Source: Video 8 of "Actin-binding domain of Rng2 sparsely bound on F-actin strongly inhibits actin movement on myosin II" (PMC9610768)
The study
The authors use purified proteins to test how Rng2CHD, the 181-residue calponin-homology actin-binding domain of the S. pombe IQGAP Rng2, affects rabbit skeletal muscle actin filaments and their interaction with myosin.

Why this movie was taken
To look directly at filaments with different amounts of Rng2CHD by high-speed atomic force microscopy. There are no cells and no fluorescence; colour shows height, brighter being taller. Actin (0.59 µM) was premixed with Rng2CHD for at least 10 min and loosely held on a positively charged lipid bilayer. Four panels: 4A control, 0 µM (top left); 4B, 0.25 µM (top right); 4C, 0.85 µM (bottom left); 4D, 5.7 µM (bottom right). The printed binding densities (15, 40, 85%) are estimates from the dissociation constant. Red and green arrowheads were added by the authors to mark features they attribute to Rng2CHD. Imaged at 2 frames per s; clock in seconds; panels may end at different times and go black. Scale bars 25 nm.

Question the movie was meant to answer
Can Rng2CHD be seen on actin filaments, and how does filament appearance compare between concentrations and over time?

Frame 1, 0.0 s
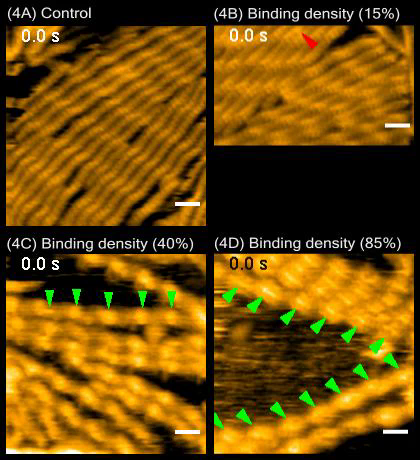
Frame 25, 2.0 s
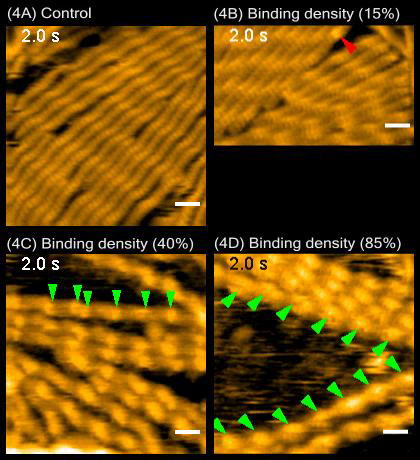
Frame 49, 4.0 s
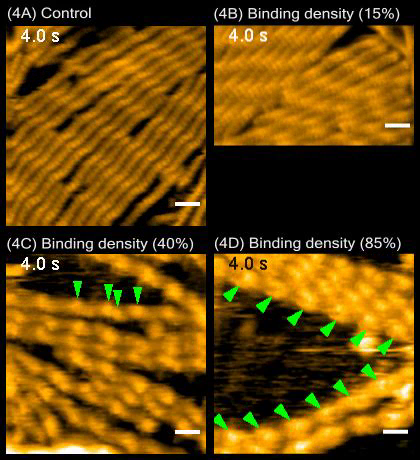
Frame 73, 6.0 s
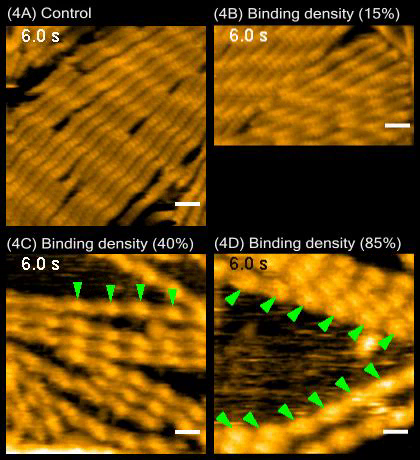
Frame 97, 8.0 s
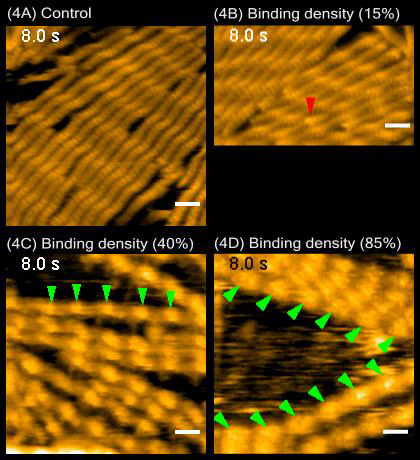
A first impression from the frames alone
One crossover seems to use two fixed sub-sites about 10 nm apart, with one favoured. Seen: read from the arrowheads over 27 scans (0.0-13.0 s), this block has a pair of marks in 8 scans, one mark in 16 and none in 3. The single mark does not spread evenly. It sits at the outer member's position in 13 scans and the inner member's in 3 (0.5, 5.5, 9.5 s), and is never clearly midway. The same two places are reused after seconds, apart from a slow drift of a few nm. The third and fourth blocks differ, because their single marks often fall near the pair midpoint. The notes describe pairs merging at a midpoint and uneven loading, but not this two-position behaviour. Known: subunits along one actin strand are about 5.5 nm apart, so 10 nm is close to two subunits. Inference: Rng2CHD may occupy preferred places within a crossover, not slide freely. The bias to one side would also explain why the spacing to the third block looks long. Caveat: the marks were hand-placed by the authors and my reading is good to a few nm.

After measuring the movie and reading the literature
One actin bump usually peaks left, sometimes right
At one of four bumps on a filament mixed with a yeast actin-binding fragment, the highest point sat on the left in 24 of 27 scans and about 9 nm to the right in 3, which may just be different fixed actin subunits being tallest, and whether the fragment prefers either place is untested.

Two tests this idea needs could not be run: a bare filament as loosely held as this one, to exclude rolling, and any label telling Rng2CHD from actin. One test came out against it: without drift correction the two-place pattern disappears.

Actin is two strands wound round each other; by AFM it shows a bump every 34-37 nm where they cross. The first reader noted that one bump is marked at two recurring places about 10 nm apart, mostly the left. The count is right in all 27 scans: 8 pairs, 13 left, 3 right, 3 blank. But the marks were evidently copied between scans, and 13 of 17 pairs are exactly 10 pixels apart with arrowheads 9 pixels wide.

In drift-corrected height, without marks, the tallest point of this bump is on the left in 24 of 27 scans and 6-10 nm to the right in 3, with none between. Two groups fit better than one by 23.6 BIC units, by 9.2 when the neighbouring bumps serve as reference. A single heavy-tailed group does as well with P = 0.03, before counting that this bump was picked out of four. All three right-hand scans hold in both halves of the filament's width, but five of eight pair scans do not.

The left part never leaves in those three scans, and the two heights are not opposed. So nothing is seen hopping; relative height changes. Only 2 of 8 marked pairs are resolved into two maxima, and forcing two peaks on neighbouring bumps gives a similar spacing, so 10 nm is partly resolution.

Does it repeat? One of 4 bumps here, 1 of 27 other crossovers in the panel, 0 of 33 on bare actin. My test would usually find such a split on bare actin (power 0.93 or more) but rarely in the 40% panel (0.03-0.19). Absence from the neighbouring bumps is therefore not established, and the bare field is packed more tightly.

The best reading, about even odds, is ordinary: a bump is a short row of fixed subunits, as the paper's bare profile shows, and different ones are tallest in different scans. What changes the heights, Rng2CHD, twist, rolling or the neighbouring filament, is untested; the gap to the neighbour is also fuller when the right place is high. A binding preference is not shown.

The source already reports bright spots made of two smaller ones, read as clusters along a strand. What is left as new is one position count at one bump; the nearest other work is cofilin HS-AFM.

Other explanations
1. Chance, heavy tails and selection, 0.25. For: P = 0.03 for a heavy-tailed single group before selection among four blocks, P = 0.08-0.35 for the number of displaced scans, loss without drift correction. Against: resampling blocks 1, 3, 4 never reached the gain in 600 draws.
2. Rolling, twisting or contact with the neighbouring filament, 0.2. For: height at the right place follows height in the gap below (r = 0.41-0.50; about 0.25 after removing mean height), gap 274 in inner, 228 pair, 190 outer scans; bare filaments vary in twist and subunit number (PMC11296705). Against: unmarked scans also have a high gap (255); bare panel steady, but packed tightly so rolling is suppressed (imperfect control).
3. Annotation only, under 0.05: marks are copied, but 3 raw-height scans support the right place.
4. One object sliding or hopping, under 0.05: left part stays in all 3 right scans, heights not anti-correlated. Not excluded at blocks 1, 3, 4, where positions are continuous.
5. Rigid drift, under 0.05: blocks 3/4 do not shift +9 nm. Errors in drift correction are not fully excluded (a).

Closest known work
Nearest: PMC9610768, the source itself (opened): double bright spots and clusters at crossovers. Left as new: only the position count at one bump (24 left, 3 right of 27 scans).
PMC4337605 (opened at passages): observed peak is the subunit nearest the crossover, off by up to about 2.5 nm; transient single cofilin-rod binding; peak heights rising in two substeps. Same method and lattice logic, different protein, no two-place count in those passages.
PMC11296705 (opened at passages): subunit number and spacing per half helix vary in time on bare actin; supports lattice/twist.
PMC12363965 (opened at passages): transient XCAP1 binding; 'position' means ends versus sides.
PMC8315802 (title and abstract opening only): same domain ('curly') bends actin. Searches 20-22, 25, 26, 32, 33 showed no report of places within a crossover for this domain.

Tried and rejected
Arrow spacing as evidence for 10 nm (copied marks, arrow width). Frames as independent data: each scan is held 6 frames, so N = 27. Memory of the right place: lag-1 0.17, p = 0.12; runs p = 0.15. Anti-correlation of the two places: r = +0.31. Blocks 3/4 and the other 40% crossovers as negative controls: rejected for low power, 0.03-0.19. Pixel-grid signature: spectrum unclear, so not excluded. Dose trend: 4D gave only 3 spots. Tests that could not be run: uncoloured height data, a sharper tip, loosely spaced bare filaments as a rolling control, and a label separating Rng2CHD from actin.

